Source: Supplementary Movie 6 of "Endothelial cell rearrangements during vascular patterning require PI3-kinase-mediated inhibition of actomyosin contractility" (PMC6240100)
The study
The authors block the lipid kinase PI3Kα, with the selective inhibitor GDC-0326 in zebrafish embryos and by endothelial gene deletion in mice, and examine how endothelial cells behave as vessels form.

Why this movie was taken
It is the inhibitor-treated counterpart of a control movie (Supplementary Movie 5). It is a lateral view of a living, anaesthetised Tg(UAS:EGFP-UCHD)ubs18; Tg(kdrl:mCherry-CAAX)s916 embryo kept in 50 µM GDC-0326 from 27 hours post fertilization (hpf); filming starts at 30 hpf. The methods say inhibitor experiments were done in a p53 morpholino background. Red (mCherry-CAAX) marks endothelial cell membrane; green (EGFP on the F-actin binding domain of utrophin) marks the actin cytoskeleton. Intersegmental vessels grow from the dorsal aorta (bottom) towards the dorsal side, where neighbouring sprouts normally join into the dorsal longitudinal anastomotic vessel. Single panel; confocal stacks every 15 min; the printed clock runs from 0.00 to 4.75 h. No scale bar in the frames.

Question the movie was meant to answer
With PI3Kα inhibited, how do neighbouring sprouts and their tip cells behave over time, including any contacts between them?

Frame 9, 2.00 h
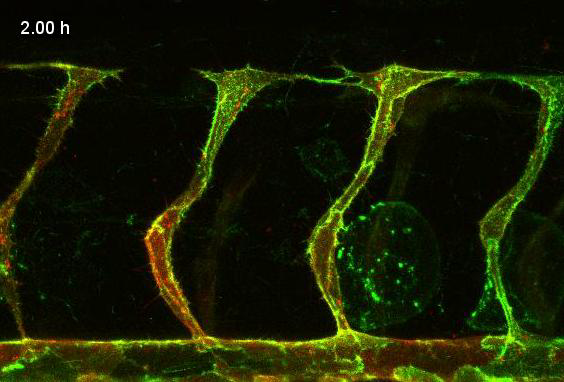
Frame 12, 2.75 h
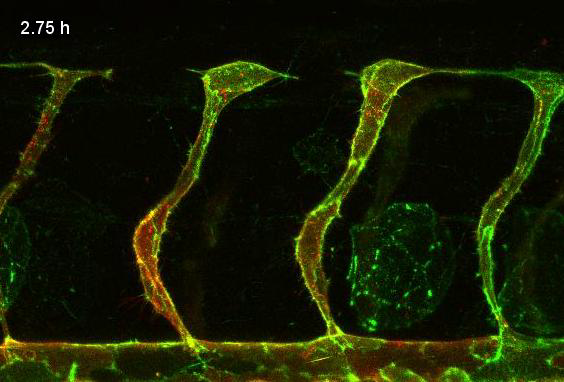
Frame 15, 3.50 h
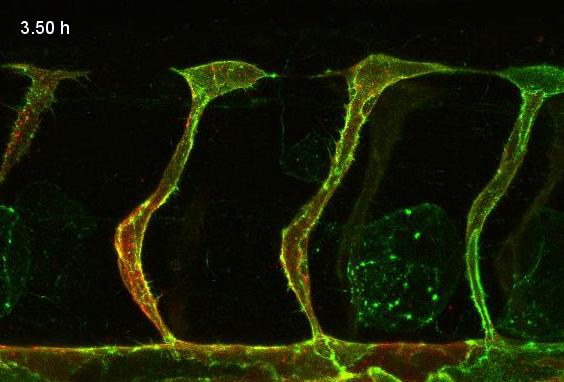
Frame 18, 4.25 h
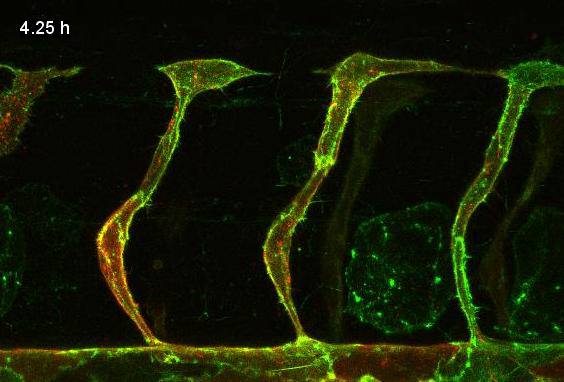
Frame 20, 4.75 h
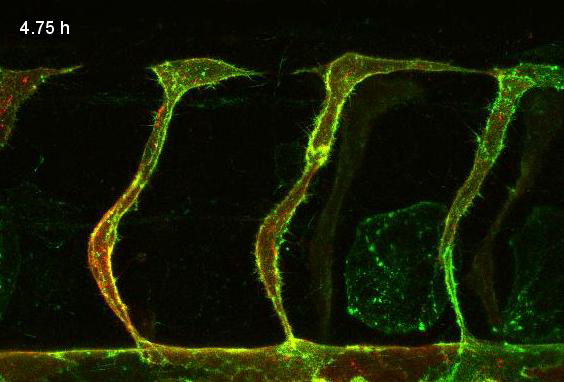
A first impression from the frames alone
The same pair of tip cells joins, breaks, searches again along the same path and breaks again. Seen: a forked, UCHD-rich strand links the cells at 1.75 and 2.00 h. It is broken by 2.25 h and the gap widens. A faint interrupted trace lies between them at 3.50 h, a hair-thin strand spans the gap at 4.00 h, and they are apart from 4.25 h. Inference: with PI3Kα inhibited, finding a partner is separable from holding it, and the failing step is probably junction reinforcement or the balance between adhesion and tension. The second strand is much thinner and poorer in UCHD than the first, so the retry may be weaker, or it may be a leftover membrane tether and not a fresh contact. The control pairs in the notes do not separate once joined.

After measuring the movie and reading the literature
Treated vessel tips join, part, briefly touch again
In one zebrafish embryo with PI3K-alpha blocked, one pair of neighbouring vessel tips forms a clear bridge, loses it as the paper reports, and about two hours later is spanned for a single frame by a much fainter strand.

When neighbouring vessel sprouts meet above the zebrafish trunk, their tip cells touch with fine protrusions and then strengthen the contact into a vessel. The reader noticed that, with PI3K-alpha blocked, one pair joined, broke, searched and touched again.

The sequence is there, in one pair of one embryo. A weakest-link score along the path between the cells is about 14-20 when unjoined. It reaches 84 and 92 at 1.75 and 2.00 h, drops to 19 at 2.25 h, rises to 36 at 4.00 h and falls to 15. The gap widens to 47 pixels by 3.25 h and narrows as both cells extend again. The 4.00 h strand is in both colours at about 2.5 times empty strips, and absent in adjacent frames. Between contacts the mid-gap is at background, which argues against a lasting thread without excluding a fainter one. The second strand is three to four times dimmer in both colours, and at a strict threshold it is not continuous.

The two events differ in weight. The first is a robust bridge that breaks. The second looks like a brief exploratory touch. The control gives limited support for calling that ordinary: 1 of 4 pairs shows a one-frame link in both colours, weaker and before joining; another candidate is red only.

The comparison of treatments is weak. Of two treated pairs that joined robustly, one broke and one held; no control bridge broke in four. That is p = 0.33. Cause and mechanism are untested in these pixels: no depth, no junction marker, no second treated movie, no rescue.

The source paper reports the main result. Its text says contacts form but fail to stabilise, the movie description names the inefficient contact and retraction, and Fig. 3g marks this very pair. Its hourly panels step from the equivalent of 3.75 to 4.75 h, skipping the second touch. The adhesion-tension idea is the authors' own, with NUAK1 rescue shown in mouse. Repeated touching and retracting was described in VE-cadherin morphants in 2009.

The observation is confirmed, and separating finding a partner from holding it restates the authors' conclusion. What is left is one faint, single-frame re-touch. Three-dimensional imaging every minute or two with a junction marker, across many treated and control pairs, would show whether later contacts are really weaker.

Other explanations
1. Leftover membrane tether, 18%. For: same general line, thin. Against: mid-gap at background in both channels for three frames, and re-extension precedes the span. A thread below detection or out of focus is not excluded.
2. Protrusions passing at different depths, 14% at 4.00 h and below 10% at 1.75-2.00 h. For: projection only. Against: the strand is smooth and collinear, y 73-74, in both channels.
3. Noise or compression, below 3%. Against: both channels at about 2.5 times the strips, absent one frame either side.
4. Separate question, cause of the break: growth, light damage or ordinary variation rather than the inhibitor, about 30%. For: one embryo; the other robust pair in it holds (1 of 2); p = 0.33; methods mention off-target effects of inhibitor plus laser. Against: the paper reports frequent disconnections and more junction gaps in treated embryos.

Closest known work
PMC6240100 (source, opened): same pair, same first break, same explanation (contractility and unstable junctions). Second span not mentioned.
PMC2685470 (nearest other paper, opened): in VE-cadherin morphants filopodia 'touch and retract several times before establishing a connection', and contacts detach afterwards. Same repeated touching; differs in cause.
PMC8977097 (opened): discusses Nesmith et al. 2017 on retraction of nascent connections and Flt1; that paper was not opened.
PMC8380458 (opened): Rasip1, detachment mainly of stalk cells at the aorta.
PMC11564304 (opened): wild-type immature junctional rings form and collapse before stable pockets; finer scale.
Left as new: one faint, one-frame re-touch after a break, in one treated pair.

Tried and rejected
Noise as the 4.00 h span (rejected). Visible persistent tether (not seen at 2.75-3.25 h). Earlier contact at 0.50 h (ambiguous). My first claim that the control freely makes equivalent faint touches: narrowed after a per-channel test to 1 of 4 pairs, weaker and before joining. A treated-control difference from these movies (not shown, p = 0.33). Failure of all treated pairs (rejected). The reader's stress on low UCHD: most of the drop is shared by the membrane channel.

